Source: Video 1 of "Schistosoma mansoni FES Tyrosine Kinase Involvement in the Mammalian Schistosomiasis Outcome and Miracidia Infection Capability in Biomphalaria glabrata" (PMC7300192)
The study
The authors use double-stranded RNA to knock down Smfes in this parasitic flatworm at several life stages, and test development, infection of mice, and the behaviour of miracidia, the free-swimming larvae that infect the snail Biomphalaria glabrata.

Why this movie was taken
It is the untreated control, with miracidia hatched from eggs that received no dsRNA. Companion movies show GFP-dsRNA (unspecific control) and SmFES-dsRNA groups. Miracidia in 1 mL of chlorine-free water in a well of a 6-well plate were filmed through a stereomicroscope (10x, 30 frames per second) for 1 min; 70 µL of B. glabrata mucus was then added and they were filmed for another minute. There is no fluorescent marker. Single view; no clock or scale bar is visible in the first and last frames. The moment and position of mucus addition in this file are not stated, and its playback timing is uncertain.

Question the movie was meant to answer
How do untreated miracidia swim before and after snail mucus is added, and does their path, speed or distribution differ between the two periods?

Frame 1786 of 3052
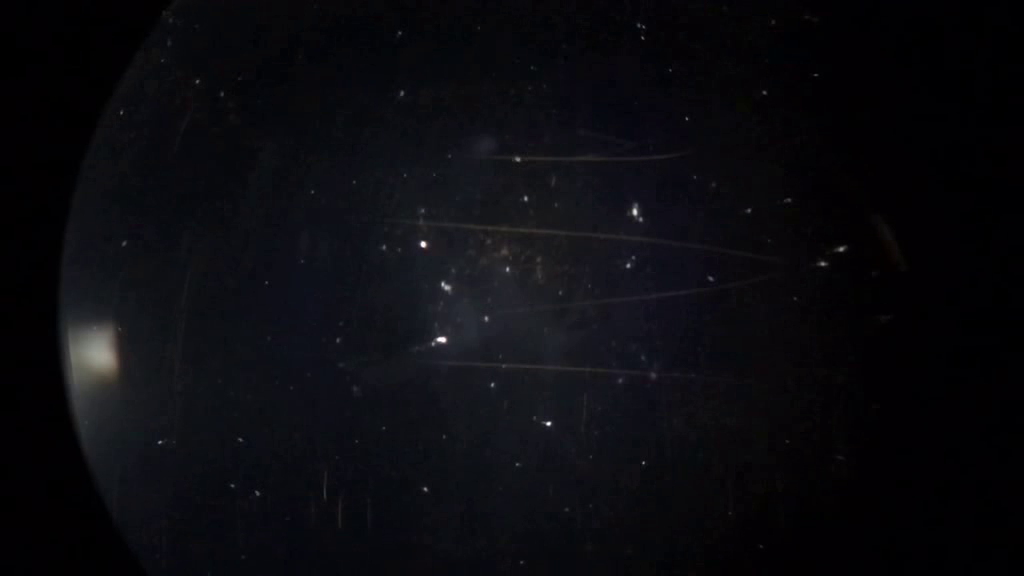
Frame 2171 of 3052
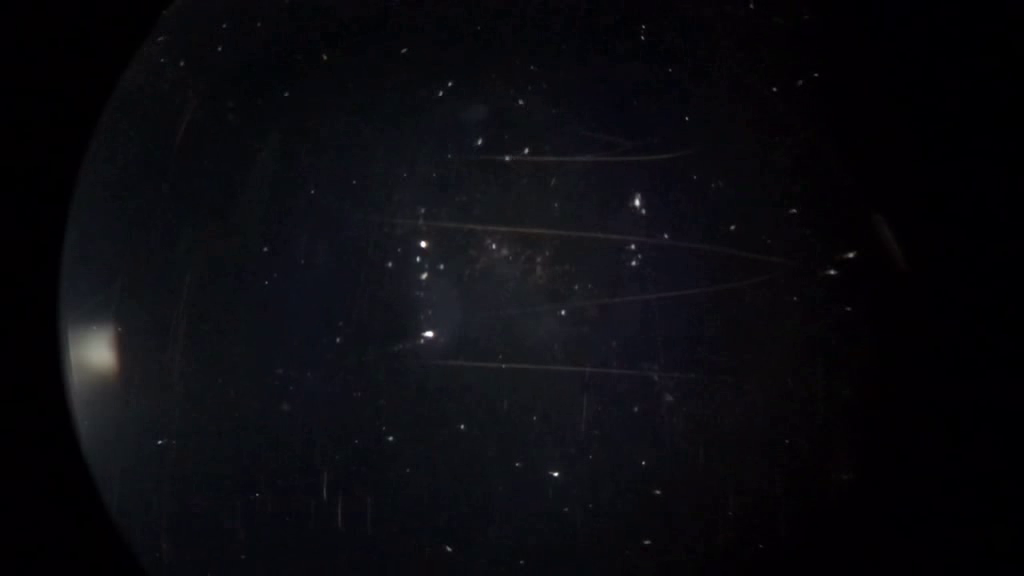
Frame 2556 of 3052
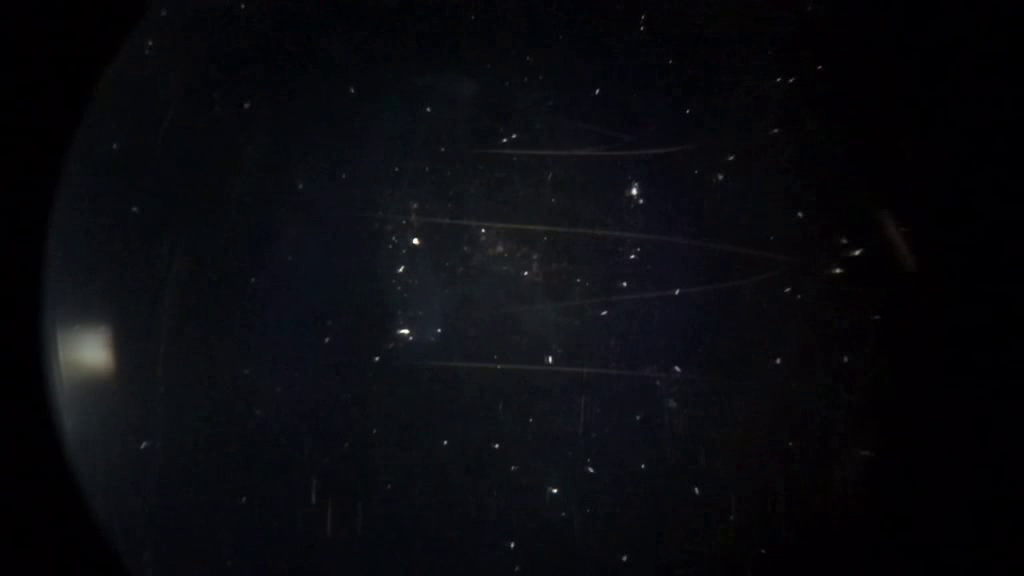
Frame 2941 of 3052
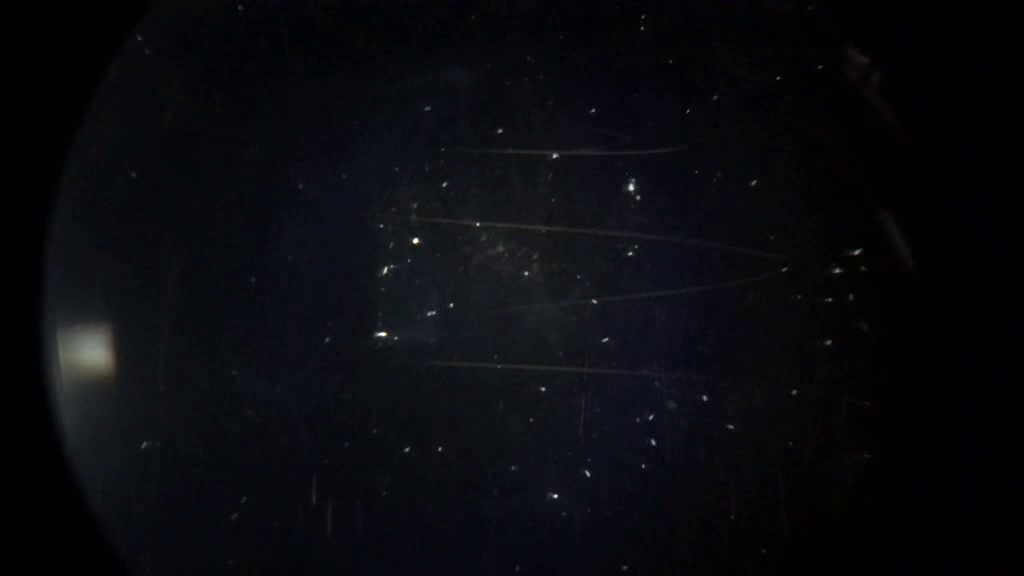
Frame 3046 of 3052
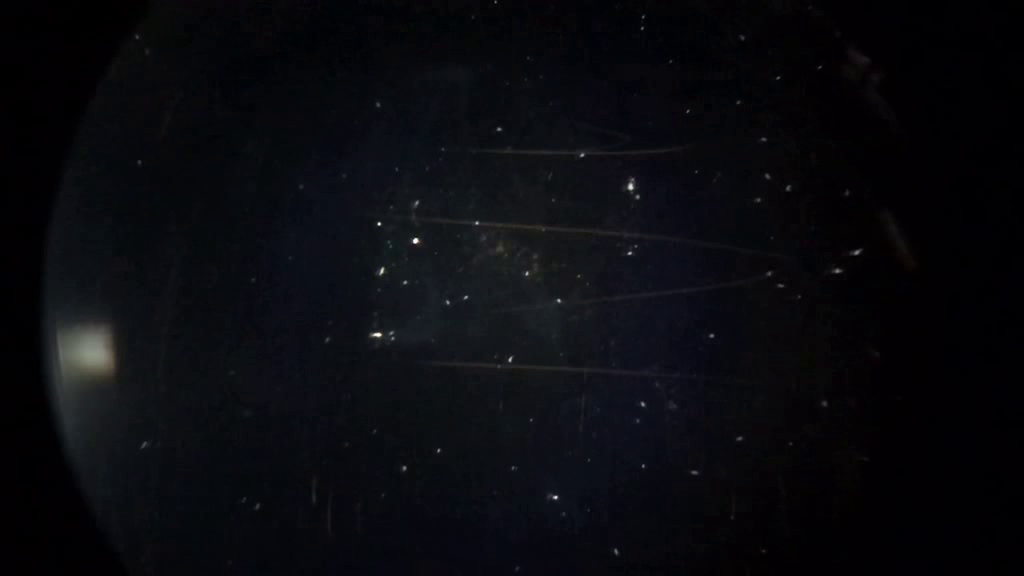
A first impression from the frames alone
A small detached mucus wisp holds several larvae. Seen: the wisp separates after frame 1480, drifts ever more slowly, and stays recognisable for roughly a thousand frames. One larva reorients at its edge in frames 1903-2065, and three or four circle beside it in frames 2170-2380. This is a small, visible cue structure away from the main site, so it is a natural test of whether larvae turn more at a mucus edge. Inference: larvae may turn on leaving the cue, as reported for miracidia in other work, which would trap them without steering up a gradient.

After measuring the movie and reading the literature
Parasite larvae linger beside a drifting mucus wisp
In one well given snail mucus, about four parasite larvae slowed and looped beside a small drifting wisp of mucus for longer than at comparable places, but larvae looped in many other places too, and we found no sign that they turn back on leaving the wisp.

Schistosome miracidia swim straight until they meet chemicals from their snail host, then slow and loop. The first reader saw larvae linger beside a mucus wisp and proposed that they turn on leaving it. That turning was tested and came out against the idea: sharp turns made up 45% of outward and 55% of inward steps, a difference ordinary among mock outlines. With these few larvae a true difference of 0.2 would be found only half the time, so it is unsupported, not excluded.

The lingering itself is real. The wisp can be followed from about frame 1711 to the end, rising ever more slowly and fading, with a faint stalk behind it. One larva works along its edge from about 1837 to 2071; between 2167 and 2395 two to four loop at its left and lower side, then leave. They loop beside the wisp, not round it.

Of 11 track fragments that came within 30 px, 6 stayed at least 60 frames; at 163 mock outlines the mean was 0.37 stays, the maximum 3, and 12% of entries stayed. By rotation, with one larva's fragments merged, 4 bouts compare with 0.72 expected, p about 0.005. This is about four larvae at one wisp in one of three movies, chosen after seeing it.

Several results pull the other way. After frame 2400 the wisp was still visible but only 1 of 5 entries stayed, no better than many mocks. A wisp path shifted 180 frames earlier fitted the larvae as well as the true one. Within the main patch, mocks did as well or better. Looping rose across the well from 2.7% to 30.8% of windows, with 26 long bouts far from wisp and patch. The first larva partly moved with the wisp, so drag may contribute; the later ones did not.

Looping tracks tended to sit on denser haze here and in the GFP control. Measured before each larva arrived, the link is weaker here, holds in GFP and is absent after SmFES knockdown. Neither other movie has such a wisp.

The simplest account is mucus-induced slowing and looping wherever mucus went; the cause is inferred. My tracked speed fell 56%, the paper's figure for controls. The paper reports circling at the mucus spot, and Fig. 8A draws loops elsewhere. The nearest opened paper, PMC6358113, shows arrest and tortuous paths in one mucus zone. What is left is one drifting scrap that may have served as a brief trap.

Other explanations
1. Turning on LEAVING the cue (the reader's mechanism), about 15%. The test came out against it: steps with turns over 60 deg were 45% outward (n=44) and 55% inward (n=49); 80% of 99 mocks were at or above that difference. But the test is weak: using the mock spread, a true difference of 0.2 would be found only 51% of the time, 0.3 79%. Not excluded. For: turn-back responses are cited in PMC6358113.
2. Passive carriage or drag as main cause, about 15%. For: the first larva moved up with the wisp (-0.125 v. -0.078 px/frame), and its spread was smaller in the wisp's frame than in the lab frame (5.4 v. 7.0 and 8.9 v. 10.9 px). Against: path lengths of 49-100 px against 3-16 px of wisp travel; in the 2245-2395 and 2341-2425 bouts spread was no smaller in the wisp frame (11.6 v. 10.3; 6.4 v. 6.2); they then left.
3. General post-mucus looping that happened to fall here, about 20%. For: looping windows 2.7% before to 30.8% after; 26 long bouts elsewhere. Against: mock and rotation tests, weakened by post-hoc choice.
4. Larvae gathering at each other, or tracking artefact, about 5%. Pairs circle together, but the first visitor was alone. These rivals overlap, and the figures are judgements.

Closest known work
Nearest opened: PMC6358113. Raw B. glabrata mucus makes S. mansoni miracidia localise strictly within the application zone; an active fraction and peptide P12 lower speed and raise turning and tortuosity; it cites earlier turn-back responses and accumulation in a spot of snail water. Same: slowing, convoluted paths and lingering at the cue. What is left as new: lingering at one small, drifting mucus fragment away from the application spot.
PMC7300192 (source, opened): circling at the mucus spot; loops elsewhere drawn in Fig. 8A but not discussed.
PMC7369018 (opened; no passage matched the search words): bird schistosome miracidia, chemotactic swimming.
PMC9589101, PMC6744689, PMC9114394 (titles and openings only): snail attractants and miracidial behaviour.

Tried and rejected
First three-movie haze script returned nothing, rerun in parts. Global registration left a few px of error near the wisp, so static dots were used. The inward/outward turn test gave no support and has low power. Measuring haze before each track began shrank the main-movie link and removed the SmFES one. Time-shifting the wisp path did not separate a 180-frame-earlier path from the true one. Not possible here: a non-host or cue-free wisp, repeats of a drifting wisp, finer outlines than the compressed haze allows.

